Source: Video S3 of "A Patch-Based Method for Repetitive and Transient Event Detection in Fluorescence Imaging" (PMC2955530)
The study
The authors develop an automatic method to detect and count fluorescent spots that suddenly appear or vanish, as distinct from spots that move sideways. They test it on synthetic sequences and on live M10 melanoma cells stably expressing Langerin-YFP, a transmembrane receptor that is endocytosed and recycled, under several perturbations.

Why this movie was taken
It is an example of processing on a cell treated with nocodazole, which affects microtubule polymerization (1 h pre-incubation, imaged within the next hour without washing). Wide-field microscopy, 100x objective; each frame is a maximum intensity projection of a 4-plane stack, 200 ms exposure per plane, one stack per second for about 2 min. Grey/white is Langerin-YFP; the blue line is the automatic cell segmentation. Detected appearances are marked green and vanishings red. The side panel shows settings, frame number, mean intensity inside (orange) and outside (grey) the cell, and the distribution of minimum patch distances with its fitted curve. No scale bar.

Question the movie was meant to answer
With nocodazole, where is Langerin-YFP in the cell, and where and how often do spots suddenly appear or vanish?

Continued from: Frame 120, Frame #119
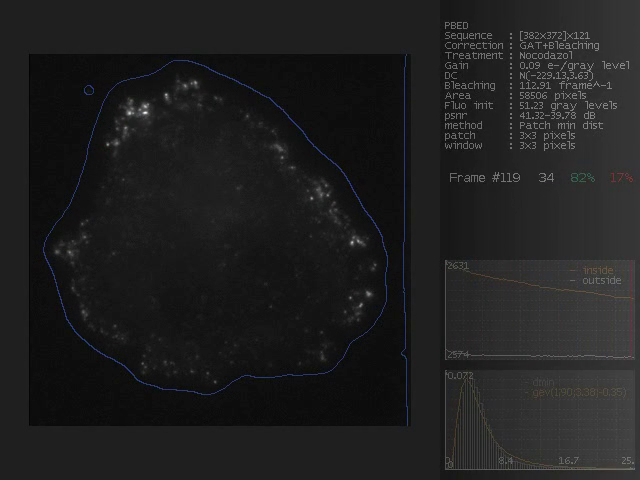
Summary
Langerin-YFP cycles between the plasma membrane and endosomes. Microtubule motors normally help carry it between the cell edge and centre. In this nocodazole-treated cell, receptor-rich endosomes sit in marginal patches at frame 0 and remain there through frame 119, without visible long-range inward transport or a dominant central compartment. Local traffic continues, unevenly. The spot marked as vanishing at frame 1 is one compartment resolving into two, and a new spot appears at frame 4. A small run of arrivals follows by frame 16, then others at frame 26 and between 35 and 46. Between frames 47 and 54 a carrier separates from a left-margin endosome, moves a short way toward the edge and collapses into a faint patch, the movie's best candidate for fusion. Nine appearances follow between 62 and 75, then sparser arrivals through frame 117. Many new spots stay compact: the frame-26 gain lasts to the end, about 93 seconds. This argues against immediate fusion with receptor spreading and favours carriers held in the cortex, joining resident endosomes, or moving into focus. Actin-based movement or diffusion probably drives these short displacements; in other nocodazole-treated cells, long endosome runs disappear but some rapid short ones remain [PMC3167862]. The falling cell mean mostly reflects bleaching.

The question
Location is clear: about 95% of the punctate Langerin-YFP signal lies in a belt from the outline to roughly a third of the way to the centre (frames 0, 46 and 119), with diffuse signal and faint spots inside. All 34 detected events fall in this belt, which covers under half of the cell. They include six vanishings: in the gap toward the apex (frame 1), the lower-right cluster (15 and 62), the left margin (49), the lower-left margin (59) and the upper-left cluster (83). The final counter reads 82% appearances and 17% vanishings: 28 and 6, or about 14 and 3 per minute.

The study's other movies give some comparison. Two untreated cells keep a bright central compartment, and one clearly has events around it, so the purely marginal pattern fits microtubule loss. Frequency is less clear: those cells end with 110 and 51 events and a cytochalasin D cell with 35. For its size, this cell falls between the two untreated ones. Single cells cannot show a change in rate, microtubule loss was not imaged, and these are detector counts, not rates of exocytosis or endocytosis.

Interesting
Appearances outnumber vanishings almost five to one, without a rise in cell mean. Untreated cells show two to three to one and the cytochalasin D cell about eleven to one, so the excess is not special to nocodazole. Receptor may arrive in packets but leave gradually, or the detector may miss losses: an isolated right-margin punctum collapses between frames 47 and 48 uncounted, and the frame-49 vanishing is a carrier moving sideways. The count is firm; its cause is not. Dual-colour Langerin-pHluorin/mCherry with TIRF could separate fusion from depth movement, and time-reversed analysis could test detector bias.

Some sites are reused. The gap toward the apex is marked at frames 1, 68 and 75, and the lower-right outer endosome gains, loses and regains signal without emptying. An upper-right position is occupied early, empty by frame 94 and filled again at 116. This could mean docking hotspots, tethered endosomes bobbing through focus, or neighbours exchanging receptor. I am fairly sure of the recurrence. Fast volumetric imaging with photoactivated Langerin, with and without latrunculin, would test this.

Endosomes favour the cell's corners and outward-curving edges, leaving the straight edge between the left tip and upper-left cluster nearly empty throughout. Untreated cells also gather them at their tips, so this clustering probably does not need microtubule loss. Cortical actin or adhesions might trap them there; in HeLa cells, myosin Vb is proposed to tether peripheral endosomes to actin [PMC2533098]. The pattern is clear in this cell, but its cause is a guess. Micropatterned cells co-imaged for actin and paxillin could test it.

